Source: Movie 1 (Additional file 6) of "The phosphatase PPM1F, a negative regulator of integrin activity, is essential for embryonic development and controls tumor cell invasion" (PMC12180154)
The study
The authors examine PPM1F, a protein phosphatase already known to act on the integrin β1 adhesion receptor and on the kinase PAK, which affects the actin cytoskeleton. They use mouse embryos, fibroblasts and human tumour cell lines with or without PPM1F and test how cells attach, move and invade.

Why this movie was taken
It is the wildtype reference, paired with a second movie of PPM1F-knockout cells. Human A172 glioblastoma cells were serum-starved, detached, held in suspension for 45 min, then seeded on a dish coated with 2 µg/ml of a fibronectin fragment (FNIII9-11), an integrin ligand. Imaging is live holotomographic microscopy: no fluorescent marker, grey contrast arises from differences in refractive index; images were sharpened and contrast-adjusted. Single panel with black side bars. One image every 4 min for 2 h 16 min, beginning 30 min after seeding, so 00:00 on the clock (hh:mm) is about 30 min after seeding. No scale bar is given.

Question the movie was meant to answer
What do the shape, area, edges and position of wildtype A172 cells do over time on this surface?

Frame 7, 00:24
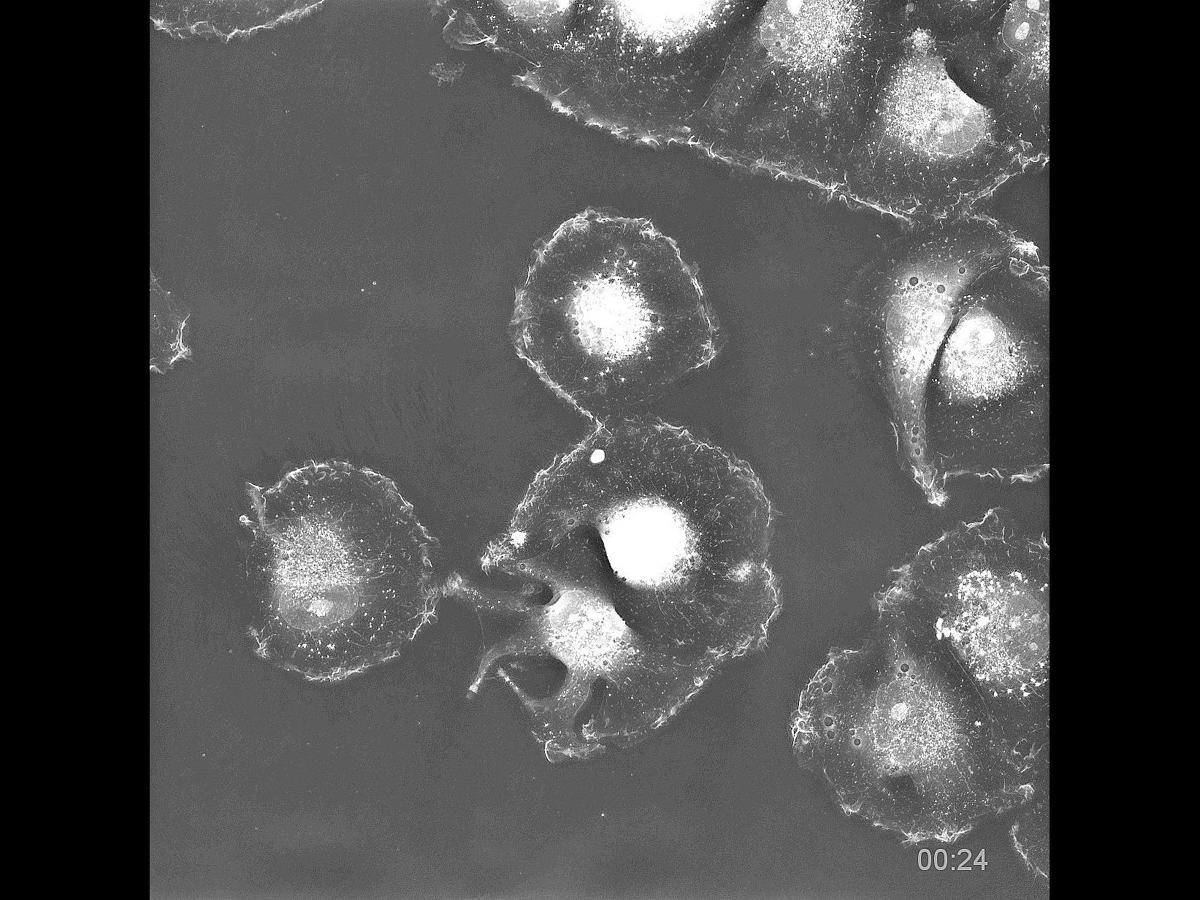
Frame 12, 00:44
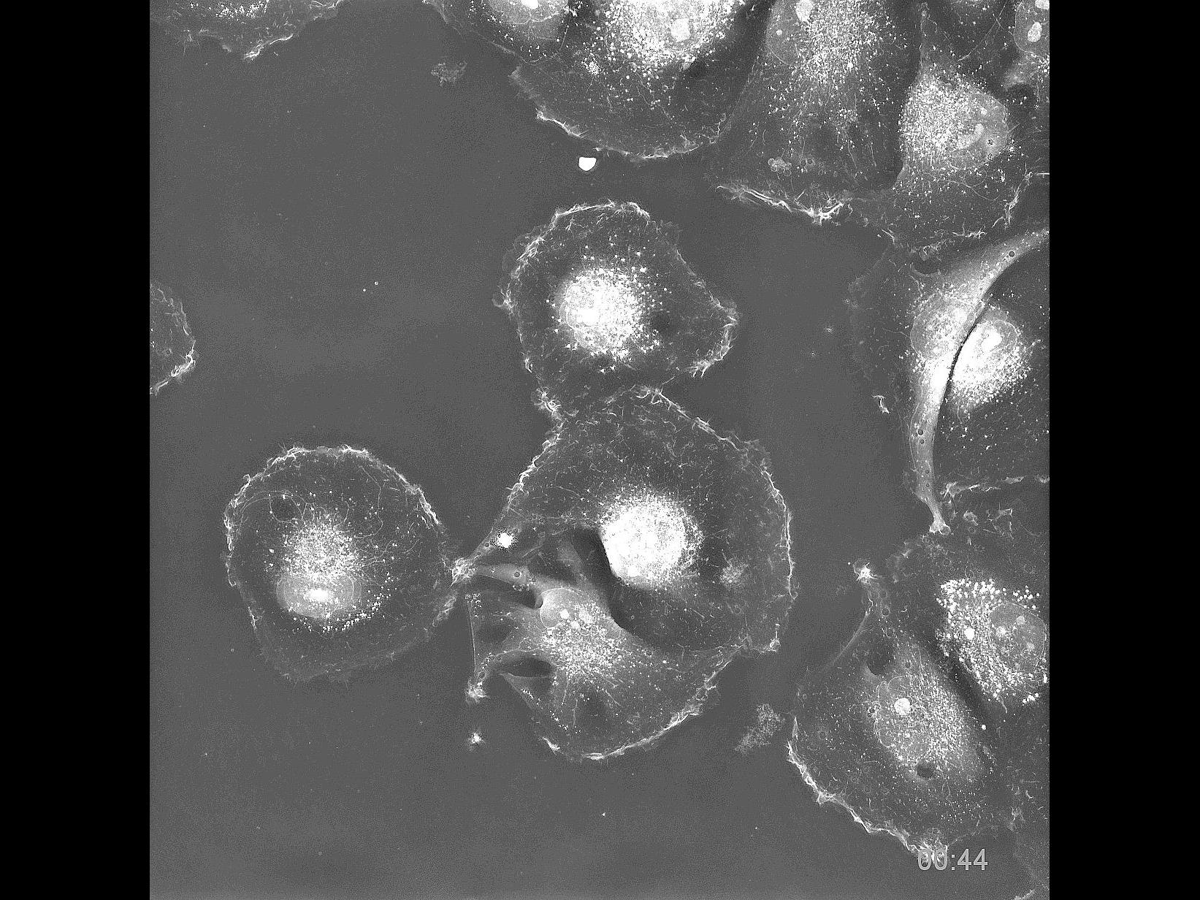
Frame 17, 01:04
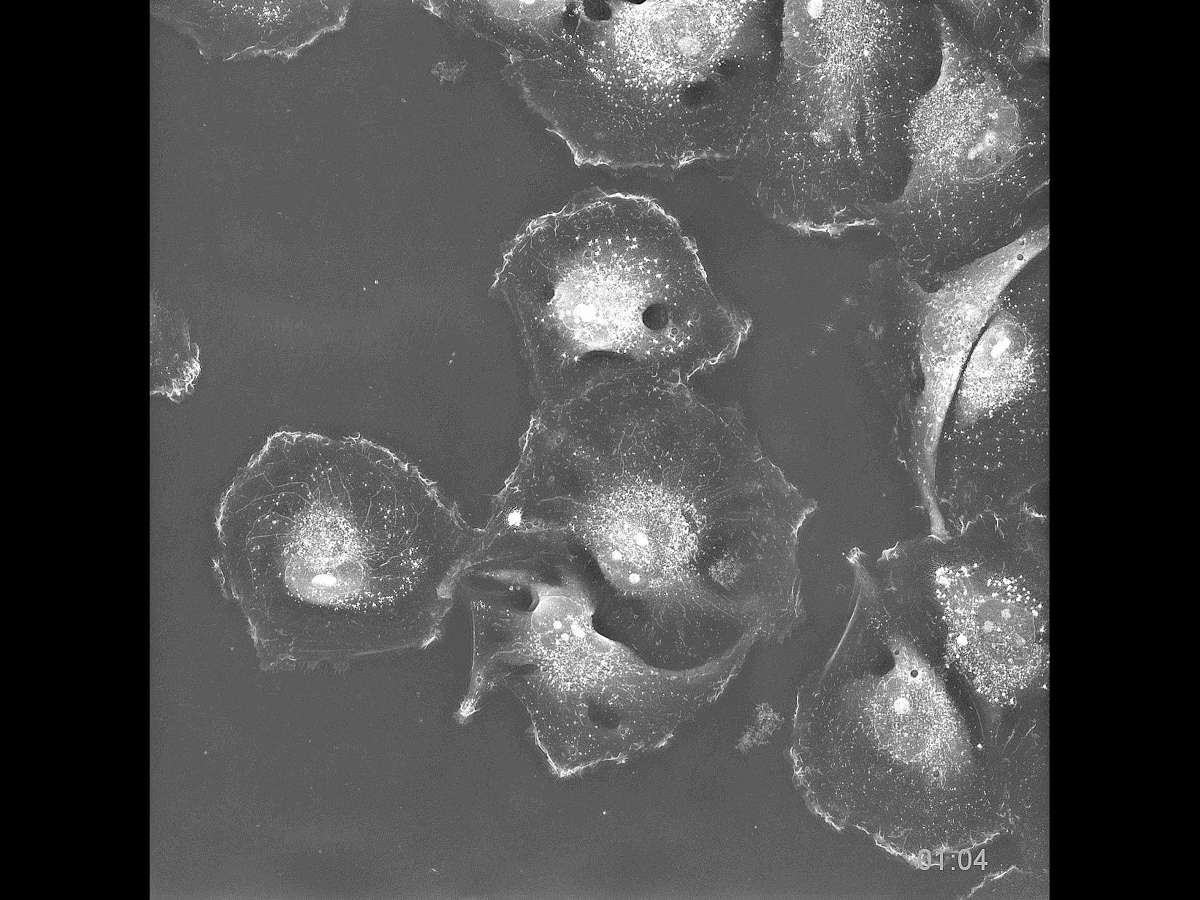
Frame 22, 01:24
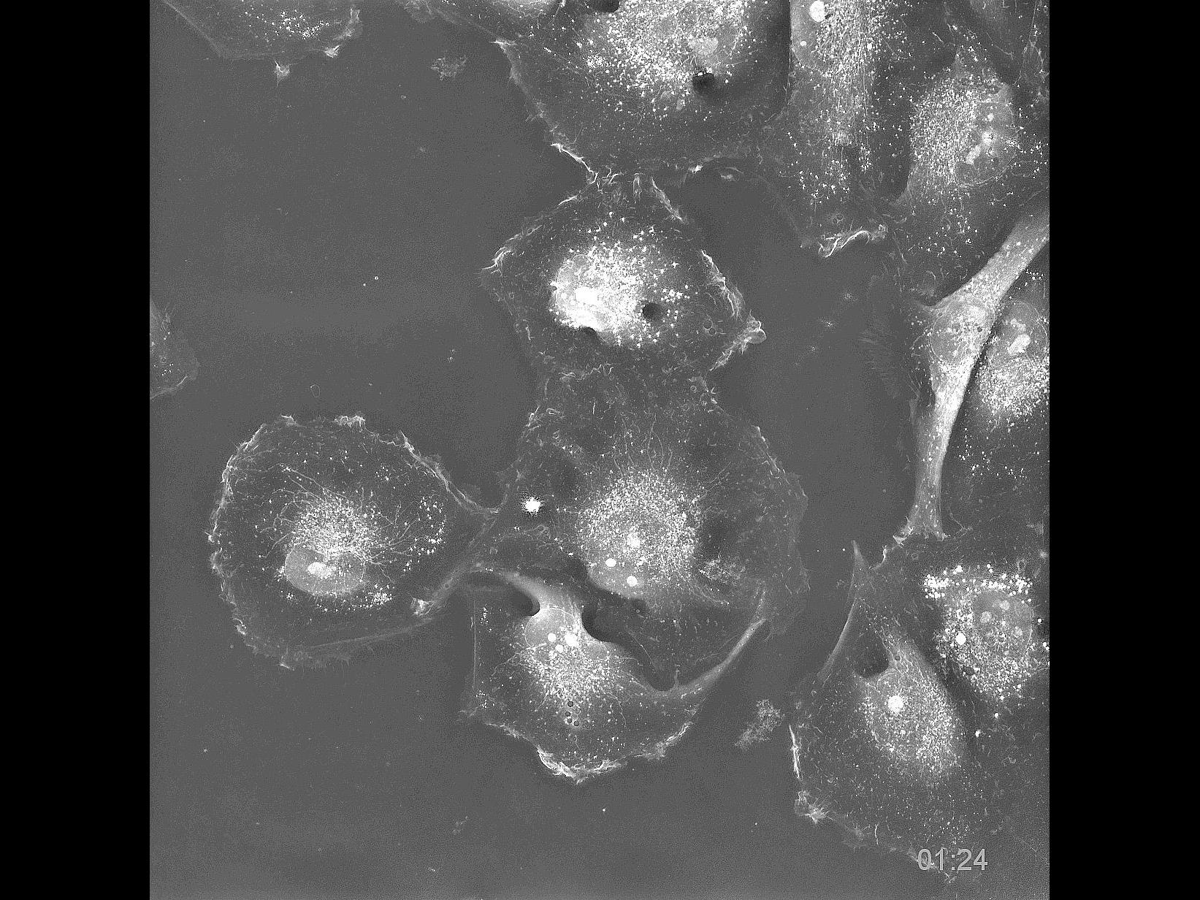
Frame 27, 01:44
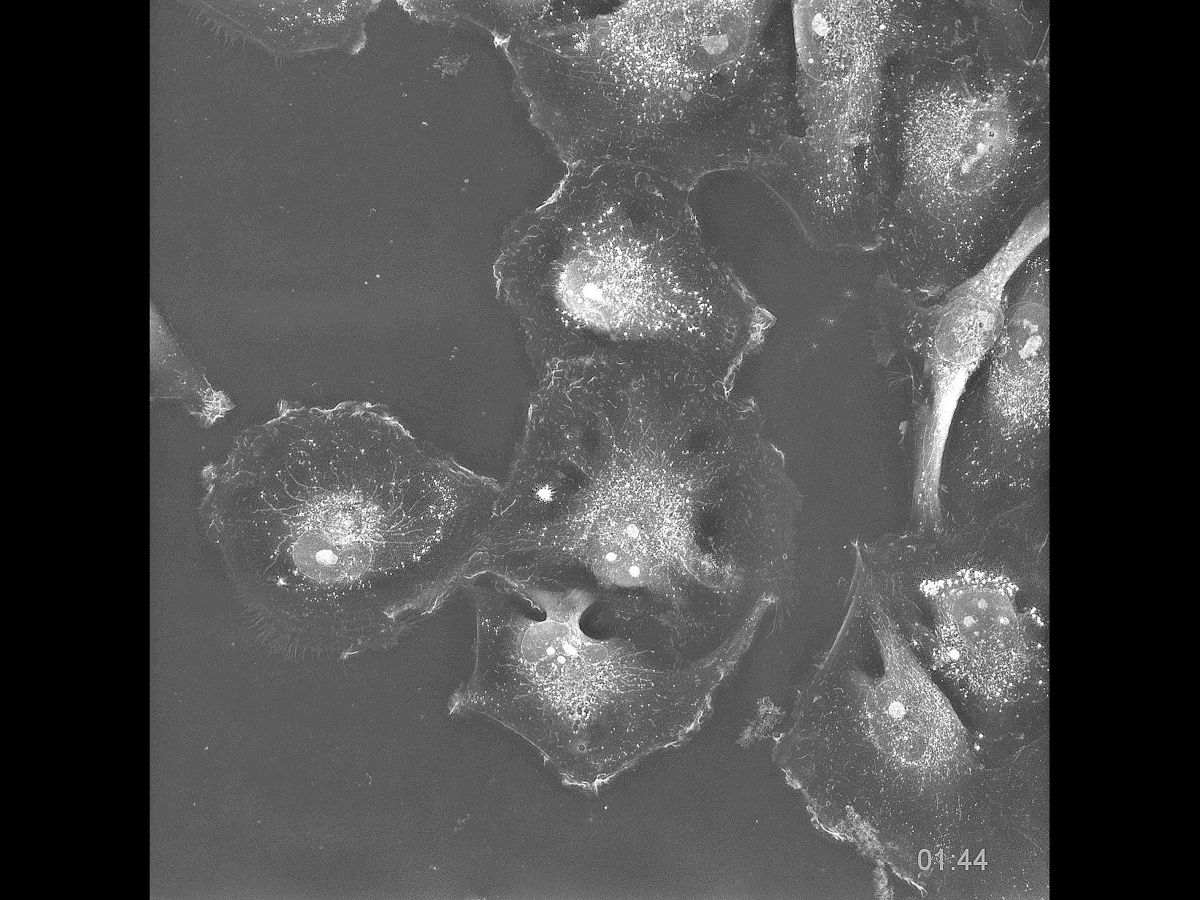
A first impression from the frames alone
Cells form one large transient vacuole each, earlier in cells that flatten earlier. Seen: besides the many small vesicles, at least four cells show one conspicuous dark round compartment for a limited time. In the leftmost and lower-right cells, whose centres lose saturation early, it is clearest around 00:32 to 00:44. In the upper isolated cell and an upper-group cell, which stay thick longer, it appears about 20 to 30 min later and shrinks or vanishes by about 01:44. The two late vacuoles overlap in time although these cells meet only around 01:20 to 01:24. Inference: a single large vacuole may mark a stage of flattening, for example fusion of macropinosomes or water export as height falls, rather than random uptake. The notes treat vacuoles cell by cell and do not link them to flattening time. Only four cells, so the order may be chance.

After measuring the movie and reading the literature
Dark spots in flattening cells, not proven vacuoles
Dark round spots come and go beside the thick centre in four selected tumour cells as they flatten, but they are not one per cell, the movie cannot show whether they are vacuoles, fluid pockets or thin bays, and their link to flattening time rests on four cells and on how flattening is measured.

What would decide the matter cannot be run here: no depth data, membrane dye or fluid tracer exists for this movie, so the nature of the dark spots stays untested.

Spreading A172 cells have a thick, organelle-filled centre and a thin surrounding sheet. In all four cells the first reader named, a dark round spot appears at the edge of the thick centre and later shrinks or fades. In ten tests on these cells, at most 5.5% of pixels at the same distance from the body are as dark, so the spots are real local features of the images.

'One large vacuole each' does not hold. All four cells have further dark bays, and a central cell has three patches that deepen to the last frame. The lower-right spot is already present in frame 1.

What are they? In the upper cell the spot starts open toward the sheet and becomes enclosed: bright directions rise from 0.38 to 1.00. The upper-group cell does so partly, to 0.67-0.79. The lower-right cell starts mostly enclosed, opens and closes; the leftmost shows no trend. So a thin bay being surrounded and filled is clear in one of four cells. Small vacuoles have a clear bright rim in four of five cases; three of the four discs lack a steady one, while the leftmost has a modest one, which favours a vacuole there. The upper and upper-group discs are darker than the medium, as is an open cleft between cells, so darkness does not reveal fluid. I put a thin bay at 0.45, a vacuole at 0.23, a fluid pocket under the cell at 0.22 and mainly halo at 0.10.

The timing claim did better than I first thought. Using the steepest-edge frame, the spot follows half-flattening by 24-36 min by clipped pixels and 16-36 min by a similar threshold. A third measure gives -60 to +32 min and a fourth loses the order. With four hand-picked cells and a one-in-six chance of this order, it remains a lead.

The knockout movie shows no comparable large disc, but its one flattened cell is partly out of view. The nearest paper I opened describes round, resorbing vacuole-like dilations after osmotic change or stretch. The source paper does not discuss the spots in the passages and figures I read.

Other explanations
1. Fluid pocket between cell and dish (vacuole-like dilation), about 0.22. For: roundness, sharp edge, resorption; PMC4490354 shows such structures form by confined water and need an opening in the cytoskeleton. Against: there they follow osmotic change or stretch; no such step was made here, and the patches last tens of minutes.

2. Intracellular vacuole (for example fused macropinosomes), about 0.23, perhaps in some cells only. For: round sharp outline; modest rim in the leftmost disc, isolated rims in others; small vesicles nearby. Against: no fusion seen at 4-min spacing; no steady rim in 3 of 4; several patches per cell.

3. Mainly reconstruction or sharpening halo in a concave recess, about 0.10. For: values below medium, equally dark clefts. Against: darker than the equal-distance band.

4. Separate claim, timing tied to flattening. For: order in 3 of 4 proxies; lags 24-36 min by clipped pixels, 16-36 by >230. Against: -60 to +32 min by >200; order lost in the fourth; lower-right patch present at f1; other dark bays do not follow flattening; four cells chosen by eye. Two early and two late cells in the right order occur 1 time in 6 by chance (arithmetic).

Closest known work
Nearest opened: PMC4490354 (passages). Same: round, transient, resorbing spots in fibroblasts on fibronectin, at sites of low cytoskeletal density. Different: induced by osmotic change or stretch and seen with a membrane dye. Left as new: a possible counterpart in unperturbed spreading, unproven.
PMC11542918 (opened): one giant vacuole in suspended MCF-10A cells under latrunculin B, filmed after reattachment. Differs by drug and 24 h suspension.
PMC6922317 (opened): holotomography of lipid droplets, mitochondria and lipid-rich endocytic structures; no dark-disc result in the passages returned.
Abstract only: PMC4179697, PMC9630563 (macropinosomes); PMC12848619 (IRE1 during attachment and flattening).
No paper found on such discs during ordinary spreading in 8 searches; the search covers titles and abstracts only.

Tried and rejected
- Darkness as proof of fluid: the open cleft is as dark or darker.
- Ordinary halo alone: disfavoured by the equal-distance test, though a concave recess could deepen a halo.
- My earlier claim that a bay closes, as a general account: narrowed after a check, because only 1 of 4 cells shows it clearly.
- My earlier claim that discs lack a rim: narrowed to 3 of 4, because the leftmost disc has one.
- My earlier by-eye 'sharpest' frames: replaced by the steepest-edge frame, which makes the lag more regular with two proxies, in favour of the first reader.
- Whole-frame dark-patch counts: contaminated by clefts and halos in both movies.
- Gradient direction and interior texture: not discriminating; darker toward the body only in the upper cell, f16-19.

